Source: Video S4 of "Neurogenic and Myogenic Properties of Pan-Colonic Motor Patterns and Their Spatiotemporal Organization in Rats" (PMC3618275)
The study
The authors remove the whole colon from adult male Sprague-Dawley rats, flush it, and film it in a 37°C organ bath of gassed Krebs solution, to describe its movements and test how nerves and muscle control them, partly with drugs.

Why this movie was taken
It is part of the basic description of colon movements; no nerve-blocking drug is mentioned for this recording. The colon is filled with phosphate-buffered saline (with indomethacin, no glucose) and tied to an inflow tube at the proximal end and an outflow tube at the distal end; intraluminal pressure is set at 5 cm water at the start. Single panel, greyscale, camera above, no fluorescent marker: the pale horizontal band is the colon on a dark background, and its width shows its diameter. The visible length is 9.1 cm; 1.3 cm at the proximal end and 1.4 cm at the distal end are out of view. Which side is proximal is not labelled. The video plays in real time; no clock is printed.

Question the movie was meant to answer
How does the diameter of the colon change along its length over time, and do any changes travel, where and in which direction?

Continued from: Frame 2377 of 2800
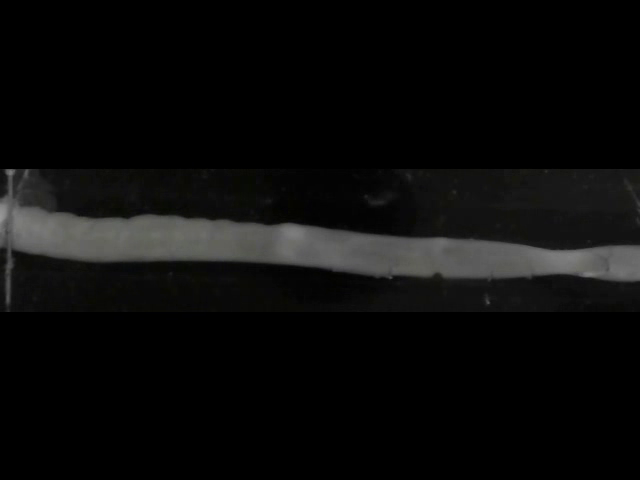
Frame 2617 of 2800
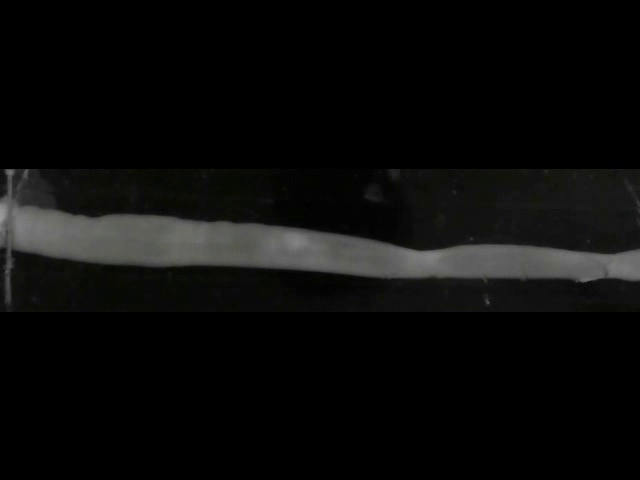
The smooth half returns to its short-ring rhythm. The far contraction, which had only deepened in place, now travels: circular muscle is recruited toward the far end, and the narrowest point shifts about 0.6 cm to the presumed vessel. The colon narrows there by roughly a quarter, while the wall where the ring began reopens by about as much.

Late in the interval, a second ring forms next to the dark spot, on its tie side, after only slight earlier narrowing. It cuts the diameter by about a quarter, deepening almost in place, as the earlier rings did before travelling. This recurrence near the familiar starting region favours a preferred trigger zone, though the far ring shows it is not the only one; refilling stretch or ICC pacing could set the timing.

The segment between the rings does not bulge, whereas the tie-side half widens by about a tenth, mostly as the new ring tightens. Some fluid has probably been displaced backward, with inflow possibly contributing. Ripples in the tie-side half still run toward the tie, opposite to the rings, without becoming a large front.

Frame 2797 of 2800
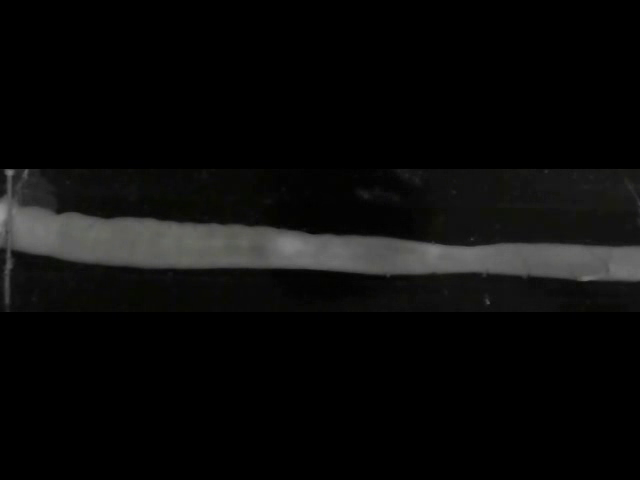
The second ring now travels toward the far end, as the earlier short rings did: its narrowest point moves by about 0.5 cm and crosses to just beyond the dark spot, while the wall where it formed reopens by roughly a fifth. The ring first tightens by about a tenth and broadens, then slackens slightly near the end, so muscle excitation probably rises before it begins to fade. Ahead, the far ring dissolves and the colon at the presumed vessel widens by over a third, probably through relaxation and fluid pushed from behind.

The tie-side ripples extend into mid-colon, which narrows by about a tenth and gains a small notch beside the pale patch late in the interval. Near the tie the ripples still run toward it. ICC pacing probably underlies them; the notch could be another ripple or a wall fold, and no large front has formed.

The recording thus ends with three patterns: shallow ripples running mostly toward the tie, repeated short travelling rings, and one long contraction that crossed both halves. All large contractions ran away from the tie, favouring, without proving, a proximal tie side.

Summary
The isolated colon moves fluid by passing circular-muscle contraction along its wall, without input from the brain or spinal cord. No clock is shown, so times are frame numbers. It began distended, with a mid-colon constriction (1) that spread through the smooth half (271-409) and then relaxed (493). Two further short rings began near the dark spot, about 400 frames apart, and travelled toward the far end (847-1555) while the wall behind refilled. A stronger contraction began beside the tie (1201-1309), crossed mid-colon and reached the far end by 1813, covering roughly 8 cm. Muscle behind its front stayed contracted, which probably limited backflow. The dark-spot region loosened first, then almost the whole colon let go nearly together (1939-1945) and refilled. Short rings returned (2377-2797). Shallow ripples ran through the tie-side half, mostly toward the tie, every 75-90 frames. In rat colon, nerve block with tetrodotoxin stops long contractions and propulsive rings but spares proximal ripples (PMC11101669). Enteric circuits therefore probably drive the large contractions here, and ICC probably pace the ripples, but no intervention in this movie tests either.

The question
The movie answers this partly. Diameter changes differ along the colon and travel in two directions. In the tie-side half and mid-colon, ripples only a few percent deep travel mostly toward the tie (1-271, 2053-2617); for a while some near the tie ran the other way and met them (847-1201). In the smooth half, short rings starting from mid-colon or beyond narrow the wall by up to about half and travel toward the far end (271-409, 847-1555, 2377-2797). One long contraction, starting beside the tie, travels through both halves in that same direction, roughly halving the diameter in many places (1201-1813). Large contractions therefore all run away from the tie. This is probably aboral, and ripples are known mainly from rat proximal colon, but the unlabelled ends leave it unproven. Hidden ends and unmeasured flow prevent tracking fluid or complete contraction paths.

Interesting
First, the long contraction takes about 500 frames to cross the colon, yet nearly the whole length regains half its width within about 40 frames (around 1940-1975), the smooth half slightly ahead. Long contractions in the study's companion recordings (Videos S1 and S2) end just as abruptly. A shared withdrawal of excitatory drive, or a mechanical release, could cause this. I am confident of the timing, not the cause. Pressure sensors at several sites, with nitric oxide or acetylcholine signalling blocked locally, could separate these.

Second, ripples run toward the tie while rings and the long contraction run away from it. Two pacing systems in the same wall could explain this, and ripples might mix or hold back contents. The direction is clear; the function is a guess. Mapping slow waves with electrodes before and after tetrodotoxin would test it.

Third, the colon twists during the long contraction and untwists afterward: the dark spot rolls into view, then back (1657-2377). Uneven longitudinal shortening or mesenteric attachment could cause this. The roll is fairly certain, but a smaller roll with the first contraction (271) is the only repeat. Surface markers filmed from two angles, with attachments trimmed, would test it.

